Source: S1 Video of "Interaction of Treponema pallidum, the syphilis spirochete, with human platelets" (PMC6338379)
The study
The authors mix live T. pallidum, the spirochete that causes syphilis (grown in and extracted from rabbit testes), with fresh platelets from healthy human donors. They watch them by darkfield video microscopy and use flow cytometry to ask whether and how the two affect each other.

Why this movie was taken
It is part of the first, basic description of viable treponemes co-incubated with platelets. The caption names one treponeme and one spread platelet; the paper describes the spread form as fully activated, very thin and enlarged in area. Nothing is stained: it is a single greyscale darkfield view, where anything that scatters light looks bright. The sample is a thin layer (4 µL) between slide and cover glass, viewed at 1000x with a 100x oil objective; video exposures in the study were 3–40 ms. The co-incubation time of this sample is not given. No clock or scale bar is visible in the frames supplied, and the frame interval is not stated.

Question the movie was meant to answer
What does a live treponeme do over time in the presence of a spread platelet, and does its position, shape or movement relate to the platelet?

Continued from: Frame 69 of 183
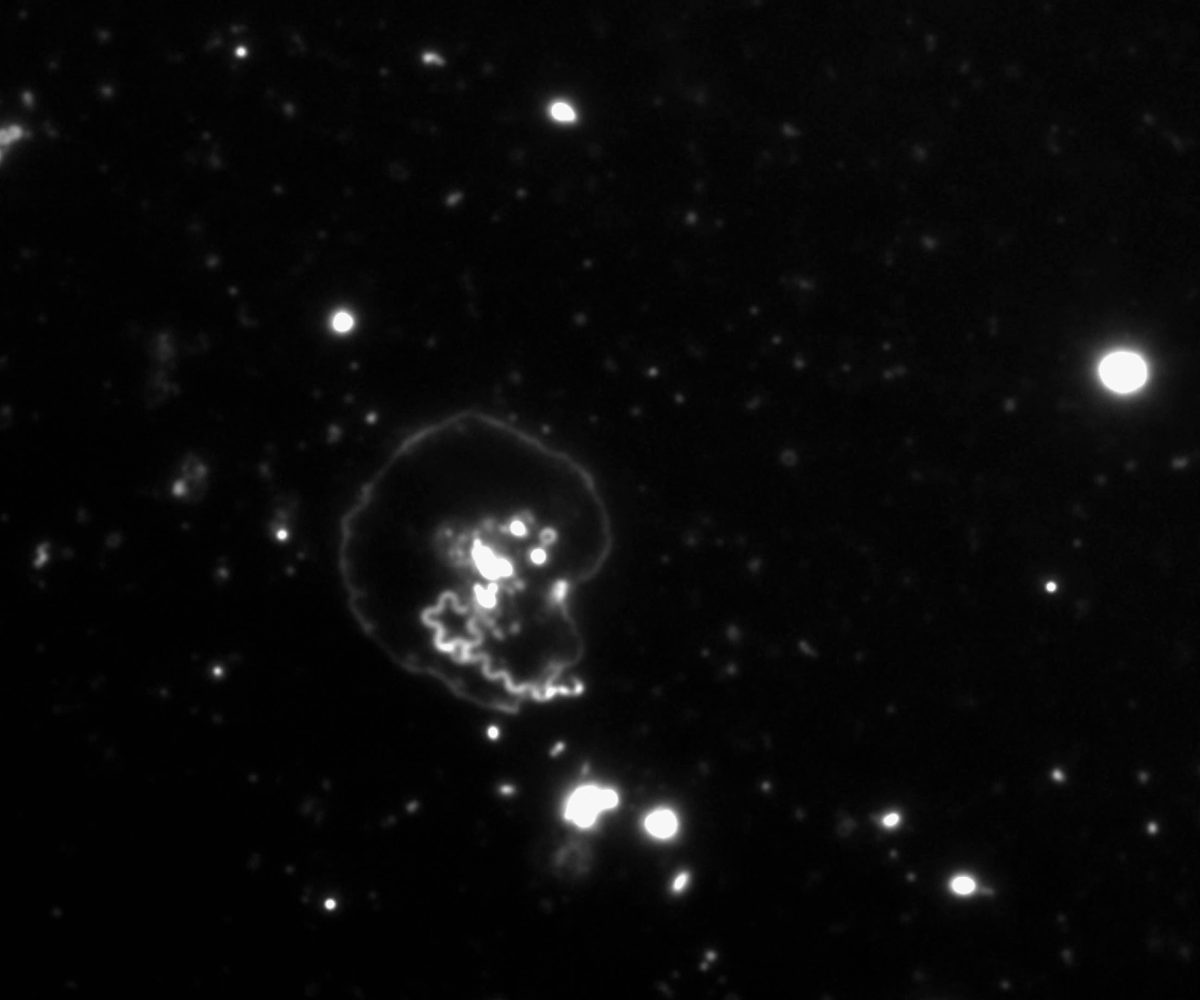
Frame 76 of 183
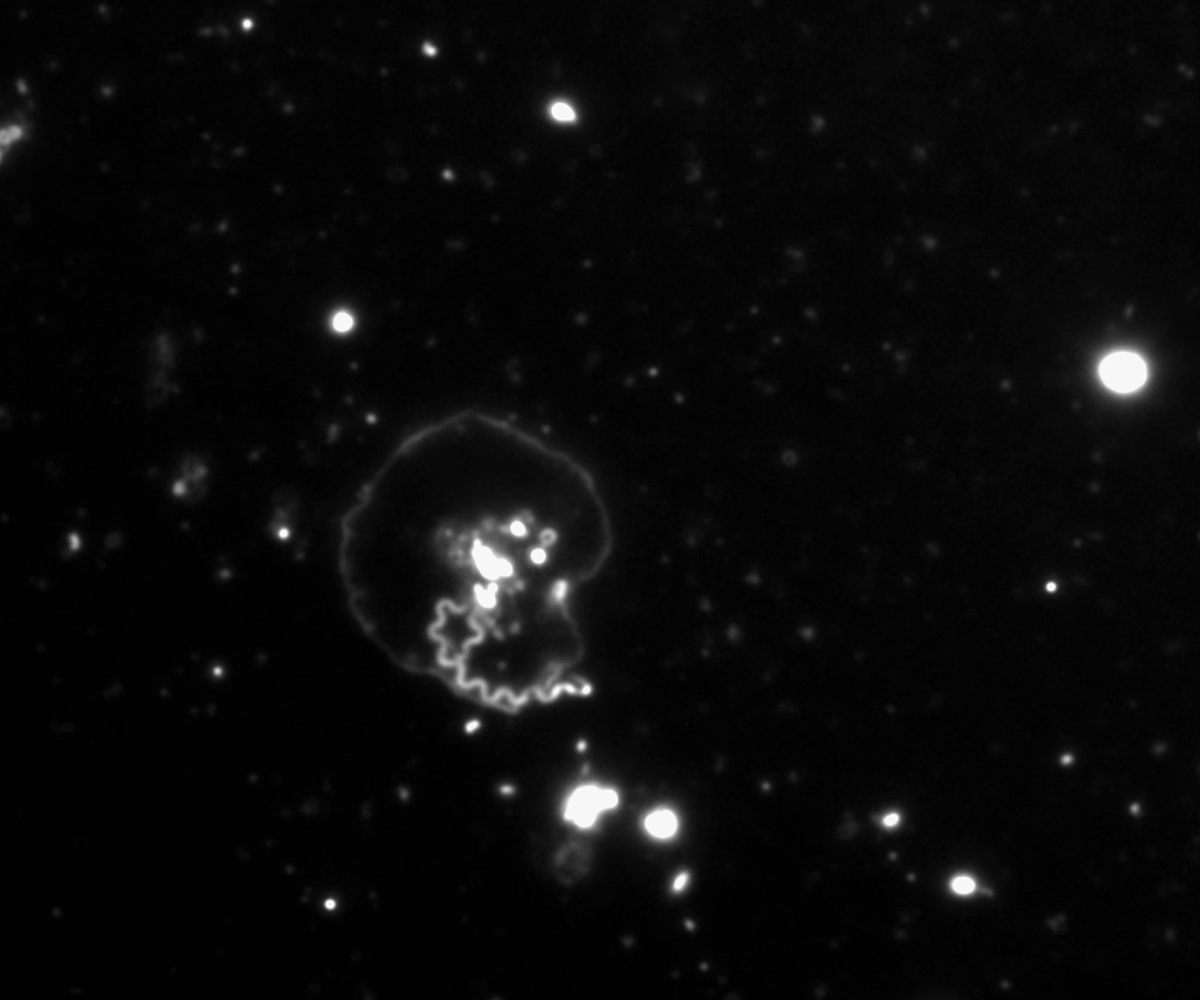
The treponeme swings its middle out to the platelet's lower margin while its free tip advances only slightly farther beyond the edge. The strand begins to sag across the lamella around mid-interval, then makes most of the move near the end, bowing into a regularly waved arc along the margin. Since the arc follows a longer path between loop and tip, the cell has probably fed body length out of the crowded bends at the loop's base, driven by its periplasmic flagella. Thermal drift of a flexible strand could contribute.

The star-shaped loop narrows and its outer side moves inward, leaving a distinct neck where it joins the strand. Its bends nearest the granule-rich core shift least, so a hold there remains plausible, but a self-crossing at the neck could also preserve the loop without adhesion.

The platelet's margin stays still as the strand returns to it, so their closeness here is transient and reversible, with no visible sign of platelet contraction or capture.

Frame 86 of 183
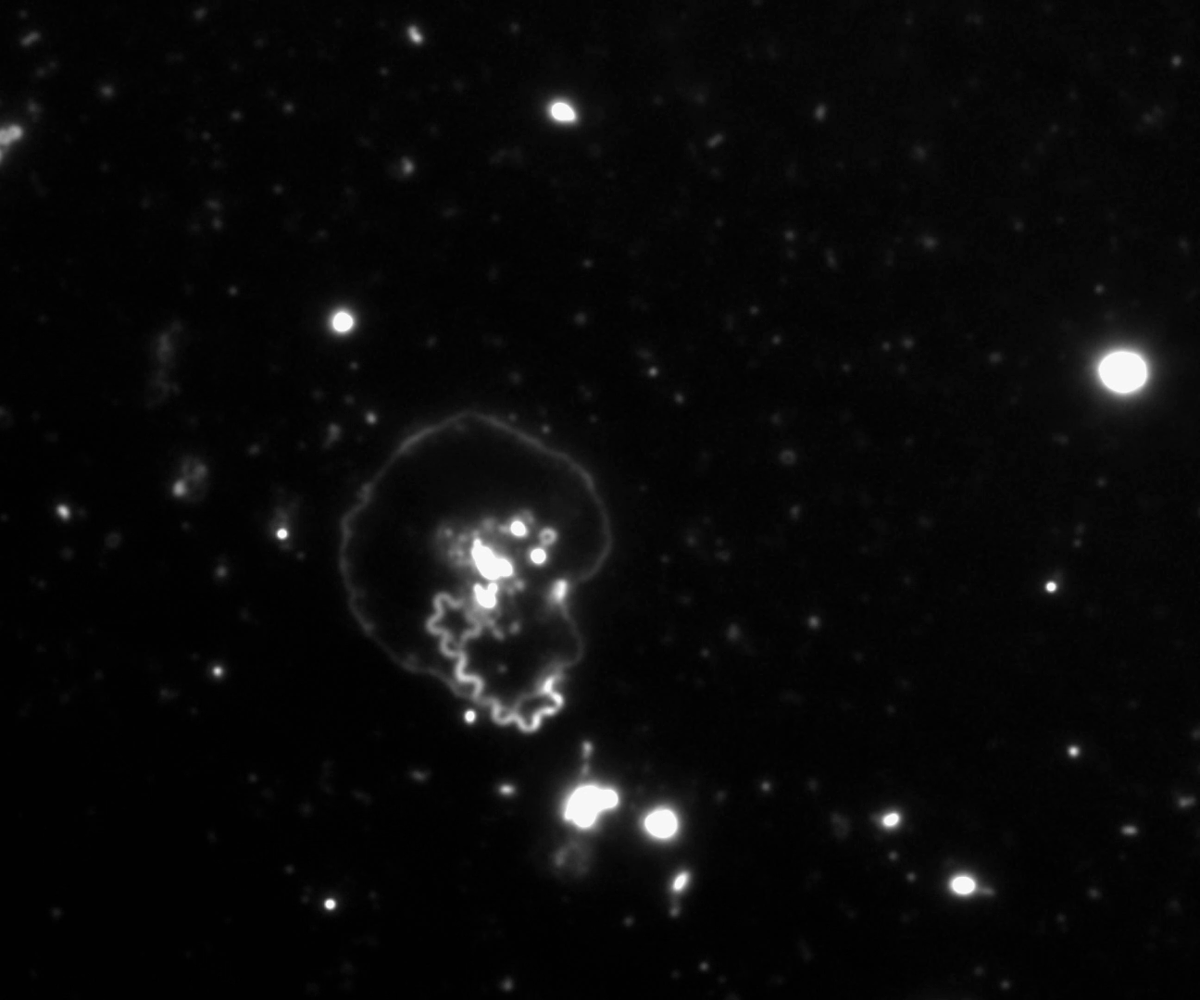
The treponeme gives up its outward reach: its free end folds back onto the thickened margin below the notch, and the stretch behind it bows outward past where the lower margin lay. The cell barely changes at first, then switches abruptly around mid-interval and largely keeps the new shape. One intermediate view shows the old tip position together with a blurred sweep outward, while nearby particles stay single, so the switch probably ran fast enough to blur within one exposure. The excursion was therefore reversible and not the start of steady escape.

The bowed stretch carries deep, regular waves, as expected if periplasmic flagella still bend the cell while its core-side part stays held. Elastic recoil or thermal motion could have helped flip the end. Return to the same thickened margin raises the chance of weak, repeated contact there, although confinement by the short free length would also bring it back.

The star-shaped loop tilts slightly but persists beside the granule-rich core, which stays still. The visible platelet margin also holds its place; any slight bulge under the bowed strand would be hidden.

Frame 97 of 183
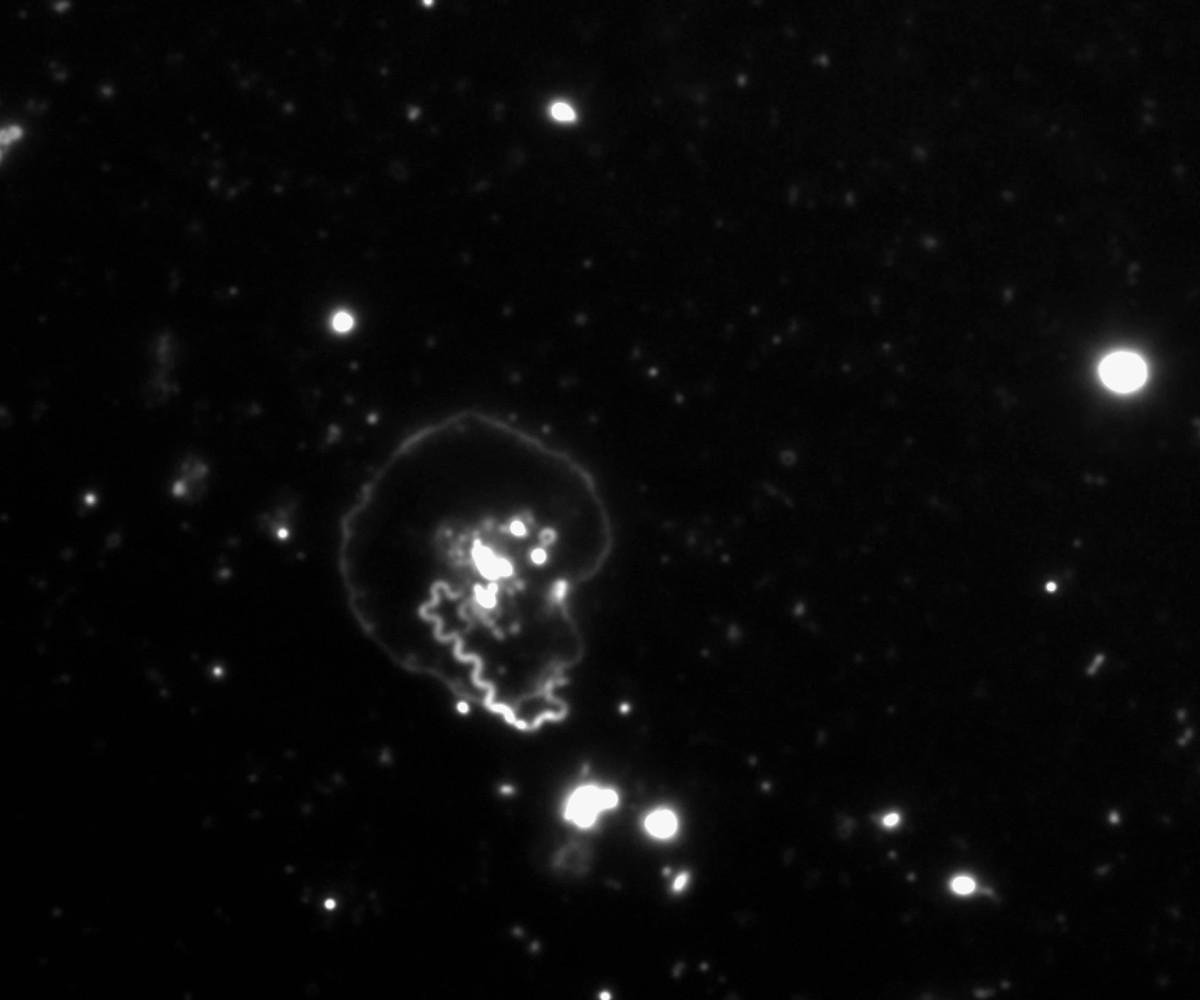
The treponeme opens its star-shaped loop and pulls the middle of its body into a straighter path, still without leaving the platelet. Early in the interval, the loop's neck parts and its core-facing side dims to a thin, tapering strand that comes out from beside the granule-rich core and ends close to the body near the old neck. This is probably the cell's other end, which had lain across the body and helped close the loop; in other work, *T. pallidum* cells end in conical tips (PMC6020297). The loop's outer side now runs as one regularly waved strand down to the lower margin. By mid-interval this shape is largely set, and only small adjustments follow. The loop keeps most of its outline after the crossing parts, so the crossing alone did not hold it; an attachment or snag at the tapered end becomes more likely, although the core's glare hides part of the cell's path.

At the other end, the compact fold loosens into a zigzag hook. A faint line, probably the platelet's margin, now shows inside the bowed stretch, so the bacterium reaches beyond the edge with no sign that it has pushed the edge outward. Flagellar bending probably redistributes the body, perhaps aided by elastic recoil, while the platelet's core and outline stay still.

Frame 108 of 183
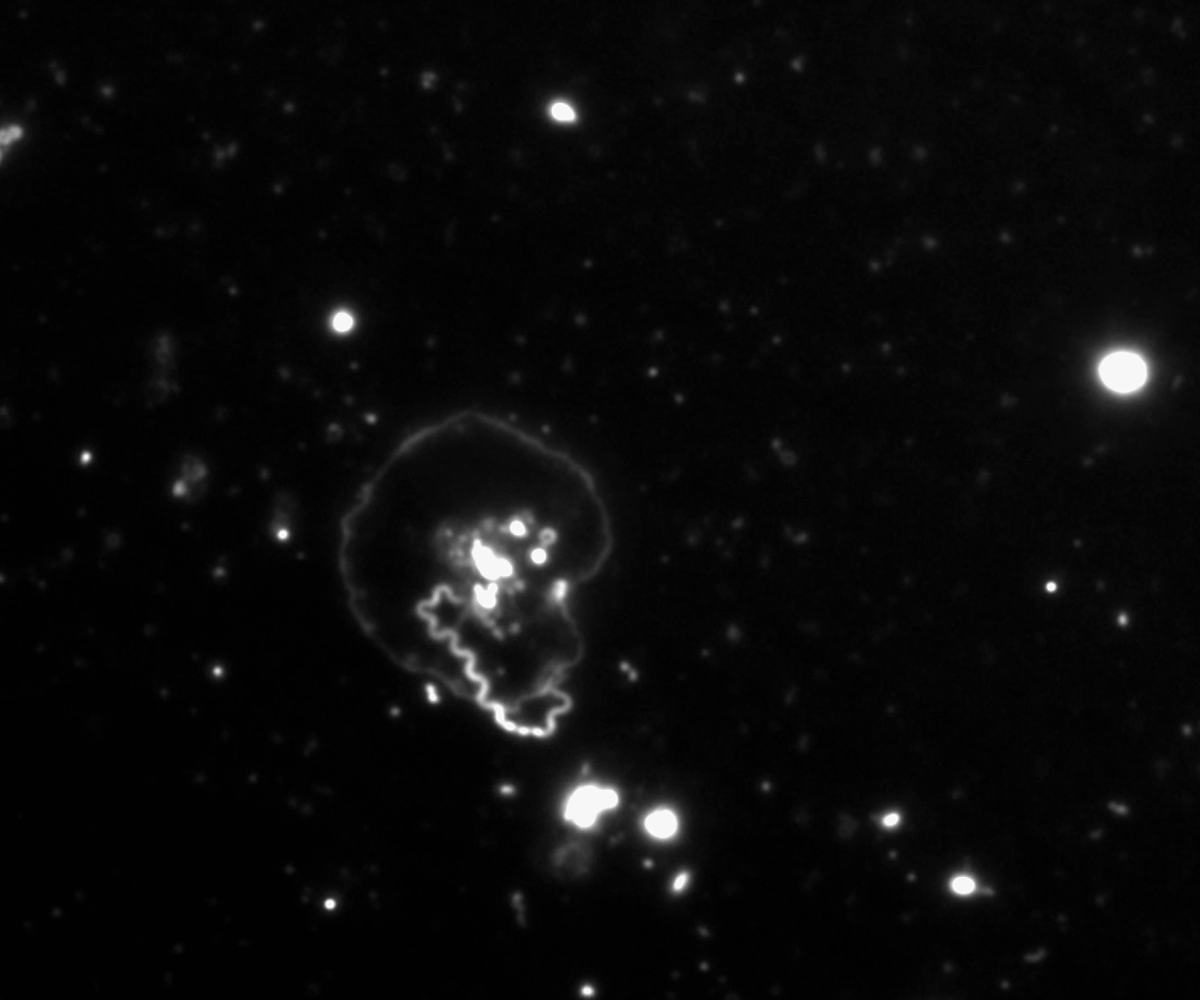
The treponeme lifts its free end off the platelet's margin, reaches outward with a hooked tip, then folds back to the edge. The lift comes early and the outward pose holds through mid-interval, before the end swings back and closes a small loop against the margin. This second excursion and return again argues against a firm bond there, and fits weak, repeated contact or a short free length that simply keeps returning. The thickened margin persists while the end is away, so at least part of that thickening is platelet.

Along the lower edge, the bacterium's waves give way to a row of bright beads. Other work describes *T. pallidum* as close to a flat wave, so this stretch has probably rolled edge-on, as rotating periplasmic flagella could cause; a tilt in depth is an alternative.

The star-shaped bends near the granule-rich core change only modestly and hold their place, so the longer-lasting hold still seems to lie there. The platelet's core and outline stay still, with no visible retraction or engulfment.

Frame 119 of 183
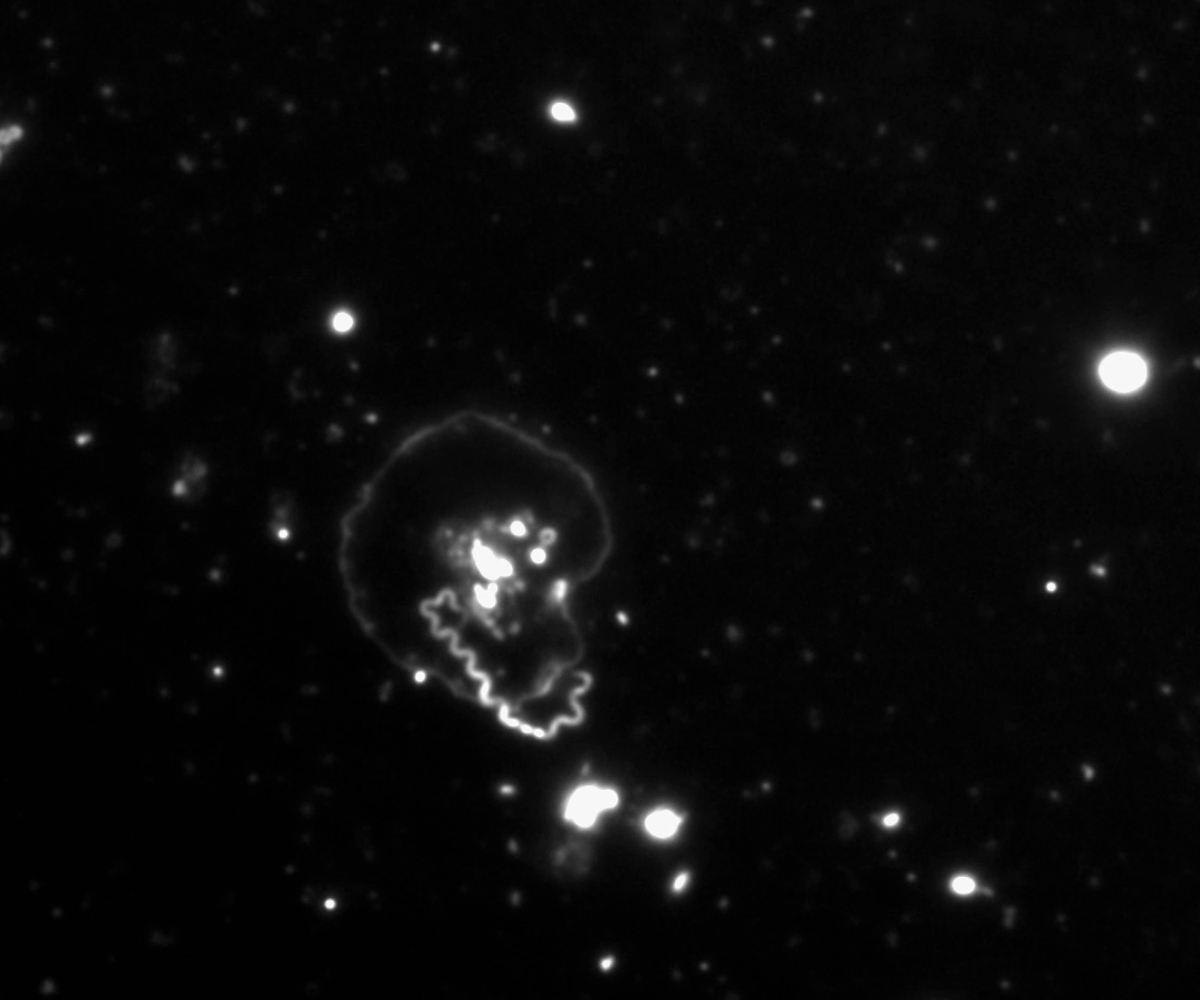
The treponeme releases its free end from the platelet's margin a third time. The end stays folded against the edge for most of the interval, then opens late and abruptly into a waved, hooked strand outside the margin; one intermediate view shows the folded pose with a faint ghost of the opened one. A pause followed by sudden release fits weak contact at the edge giving way under flagellar bending, although elastic recoil or thermal motion could also flip so short an end.

With the end away, the thickened margin and a faint line running from it to the bacterium's strand remain, so the small loop was closed partly by the platelet's own edge.

The lower stretch stays beaded and nearly in place, while the strands on either side show broad waves, so the cell's wave plane probably twists along its length. Along the straight strand over the lamella, the waves hold almost the same positions from view to view while the end flips. The cell is therefore not visibly turning or passing waves through that strand; movement is concentrated at the free end. The star-shaped loop shifts only slightly and the platelet stays still, so the hold near the granule-rich core apparently persists.

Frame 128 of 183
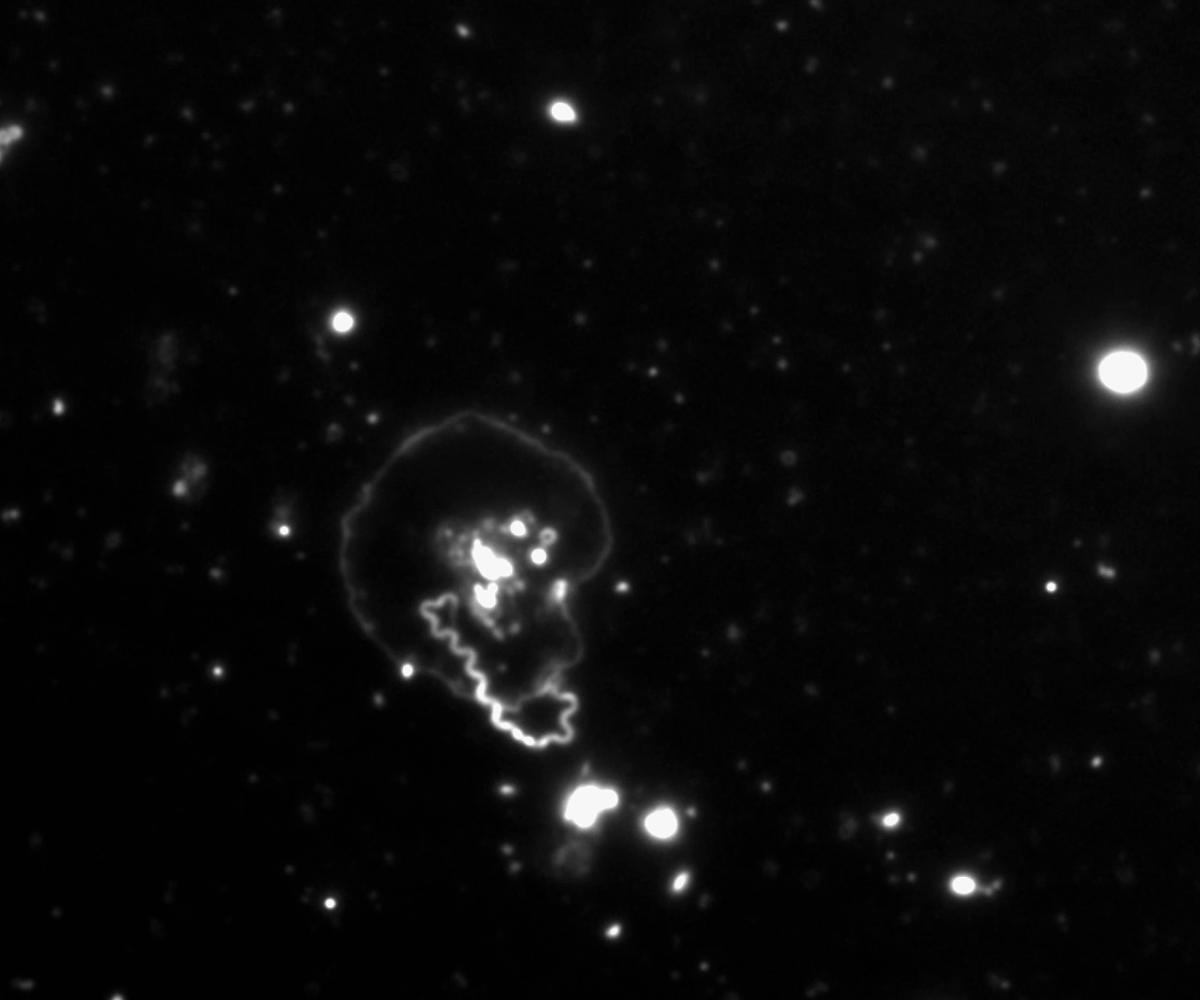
The treponeme folds its free end back to the platelet's margin, completing a third excursion and return. The hooked end stays outside the edge at first, then swings in around mid-interval and holds its new pose; one intermediate view shows both poses faintly. The tip now meets the same thickened margin. Repeated returns fit a weak, reversible contact, but a short flexible end held farther back would also revisit this place without any adhesion.

The loop this makes lies outside the platelet, with the platelet's own faint edge still closing its inner side. As the end folds in, the lower stretch bows slightly farther out and its beads partly give way to shallow waves, so this part of the bacterium has probably rolled again. The strand crossing the lamella hardly changes its waves meanwhile, so any roll is local and not a steady turning of the whole cell. Periplasmic flagella could drive it, with elastic recoil perhaps helping the fold.

The star-shaped bends near the granule-rich core narrow slightly but keep their place, so the hold there apparently persists. The platelet's core and outline show no matching movement, so the platelet is not visibly drawing the end in.

